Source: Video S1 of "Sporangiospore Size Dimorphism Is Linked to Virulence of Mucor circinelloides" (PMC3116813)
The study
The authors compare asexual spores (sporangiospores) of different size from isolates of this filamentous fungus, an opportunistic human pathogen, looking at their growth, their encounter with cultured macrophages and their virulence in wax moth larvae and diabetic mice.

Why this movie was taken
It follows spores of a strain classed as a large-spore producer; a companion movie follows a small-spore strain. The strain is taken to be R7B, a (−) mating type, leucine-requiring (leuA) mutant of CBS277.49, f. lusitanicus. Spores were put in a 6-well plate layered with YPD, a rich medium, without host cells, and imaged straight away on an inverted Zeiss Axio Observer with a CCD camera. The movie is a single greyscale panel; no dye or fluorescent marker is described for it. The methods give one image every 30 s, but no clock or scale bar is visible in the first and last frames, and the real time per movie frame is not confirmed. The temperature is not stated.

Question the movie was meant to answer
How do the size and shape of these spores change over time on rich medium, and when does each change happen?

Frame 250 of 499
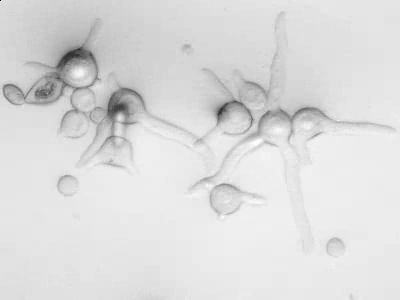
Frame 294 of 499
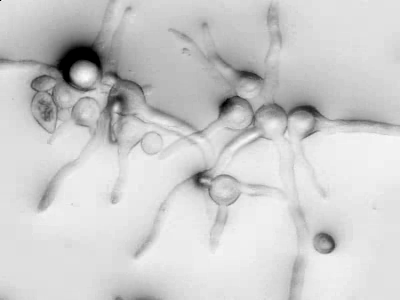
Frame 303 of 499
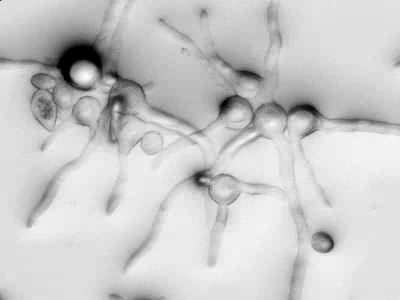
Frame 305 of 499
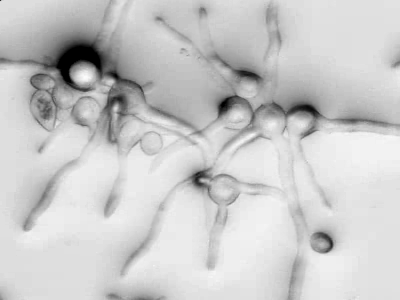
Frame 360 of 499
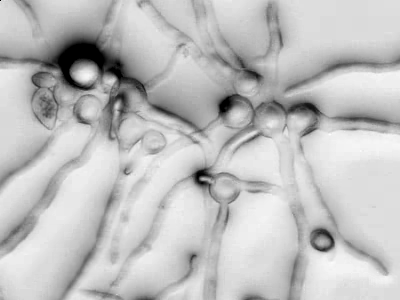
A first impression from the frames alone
Dark caps and hypha-bounded bright patches suggest cells piercing or deforming a thin liquid surface. Seen: a one-sided dark cap forms on the clump's largest spore between about frames 200 and 224 and becomes almost black by 274-287, while its centre stays bright and its width hardly changes. The central spore follows by about 237, and the drifted and small isolated spores by about 274-287. Over the same period the even background splits into grey and bright areas whose borders follow hyphae, for example along the long hypha running to the right edge, and by 399-499 each mesh has its own bright centre. Inference: my earlier reading, a spore lifting out of focus, does not explain the background domains. Menisci around cells in a thinning or shallow film would explain both. Evidence against the simple version: the trio's large spore and the first germinator are also large but get no comparable halo, so height or tilt would have to differ. Defocus with uneven illumination or automatic contrast remains possible. If a film is involved, oxygen, solutes and mechanical forces changed partway through germination, which matters for reading the timing.

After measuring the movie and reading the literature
Spores darken and cluster, perhaps under thin liquid
In both movies of spores growing without host cells, cells gradually gain dark caps or rings, and in the small-spore movie 7 of 10 close pairs moved nearer around the same time before the field froze, as expected if the liquid had become about as shallow as the cells, although the liquid surface was never imaged.

No side view, focal stack or liquid depth is available, so the cause below is inferred; the changes in the images are seen.

Large Mucor spores germinating on rich medium first look like pale discs. From about frame 200 the biggest clump spore gains a one-sided dark cap, black by 274 and nearly a ring by 300-330. Of four spores measured, three darken and one does not. Brightness also divides along the one hypha measured: equal across it at frame 150, 182 against 236 at frame 274. The first reader's description holds, except that a faint background split is already present at 150-200.

The small-spore movie repeats the effect. All 25 interior spores darken, at frames 182-202, sweeping left to right (rho 0.76); once position is allowed for, size no longer predicts onset. Darkening takes about 50 frames, with no jump. Over frames 150-180, and again over 180-210, 7 of 10 near pairs approach and 1 recedes, and then the field freezes. Approach therefore begins slightly before individual spores cross the darkness threshold. Light is lost rather than redistributed. Gaps in 9 of 10 pairs are brighter than overlapping halos predict, but in 8 of 10 they remain darker than the outer flanks (frame 210), and darkness does not point away from neighbours as a simple model would have it. Sampled frames of three macrophage movies lack the effect, but their imaging differs.

Best reading: liquid about as shallow as the cells, its curved surface bending light and pulling, then pinning, the spores (about 0.75). Thinning is favoured over growth through a fixed film by the positional sweep, but a tilted field could give the same sweep. Slow focus drift remains the main optical rival. Piercing of the surface is not shown.

The paper says wells were 'layered' with YPD; Figure 2 shows the caps and halos without comment. The nearest paper opened, PMC6824842, shows thin receding films pinned around bacteria. What is left as new is this fungal instance and its bearing on measurement.

That bearing: in 6 of 6 loosely isolated small spores the dark outline expands during halo onset, on average about three times faster than in frames 80-150 (calculated). Dark outlines in Video S2 and Figure 2B after about 90 min may therefore overstate size. No halo-free outline was measured, so the optical share is unknown. The paper separately reports enlarged spores from liquid culture, and its main conclusion is not overturned. Focal stacks of a sealed deep layer and an open shallow layer would decide.

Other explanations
1. Slow focus drift or tilt, or cells lifting, with uneven light (about 0.12). For: no focal stack; a tilt could mimic the left-right sweep; S5's lifted germling gives dark/bright blobs. Against: net light loss, the S1 brightness step along a hypha, and concurrent approach then arrest.
2. Automatic contrast or lamp drift as sole cause (about 0.02). For: global dimming in both movies. Against: dimming runs from the start, while caps are local and late.
3. Change in the cells themselves: pigment, wall, secreted matrix (about 0.05). For: not tested chemically. Against: the halo reaches about 12-14 px at its 10% edge while half-radius is about 7-9 px.
4. Cells growing up through a film of fixed depth (about 0.25; a form of the meniscus idea). For: spores enlarge before onset. Against: S2 onset follows position rather than size.
5. Adhesion or currents causing the approach (about 0.05 as full explanation). For: S1 spores already drift together well before caps; approach in S2 slightly precedes strong darkening. Against: does not explain the optics. The left S1 spore's move at about 250-274 runs beside an elongating tube and is not counted as capillary.

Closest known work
Nearest opened paper: PMC6824842, where a thin receding liquid front leaves microdroplets pinned around bacterial cells and aggregates. Same: film near cell scale, pinning by the liquid-air interface, time-lapse. Differs: bacteria on drying surfaces, no fungal germination or apparent-size problem. Left as new: the Mucor instance, its timing relative to germination, and its effect on apparent spore size.
PMC9239063 (opened): liquid films about 10 um deep around Coprinopsis hyphae with altered oxygen; no germinating spores or caps.
PMC4850448 (opened): S. aureus draws water from agar and surface tension confines colonies; no isolated growing spores.
PMC6718406 (abstract only): capillary attraction of drops; non-biological.
PMC5766585 (abstract only): spore germination image analysis; not checked for menisci.
My 8 searches found no paper on menisci around germinating Mucor spores; this is a limited search of open titles and abstracts.

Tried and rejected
Darkness direction against nearest neighbour in S2: no relation (mean cosine 0.09 at frame 200, -0.14 at 210; n=15); counts against a simple outward-cap rule, though masks included neighbours. Junction brighter than outer flank: failed (only 1 of 10 at frame 200, 2 of 10 at 210); only the weaker comparison with superposition held. Larger spores darken first in S2: rho -0.43 (p=0.03) lost after controlling for x. Capillary capture of S1's left isolated spore: not claimed. Single-frame focus jump: rejected. Cap direction in S1: abandoned because circles were mis-centred.

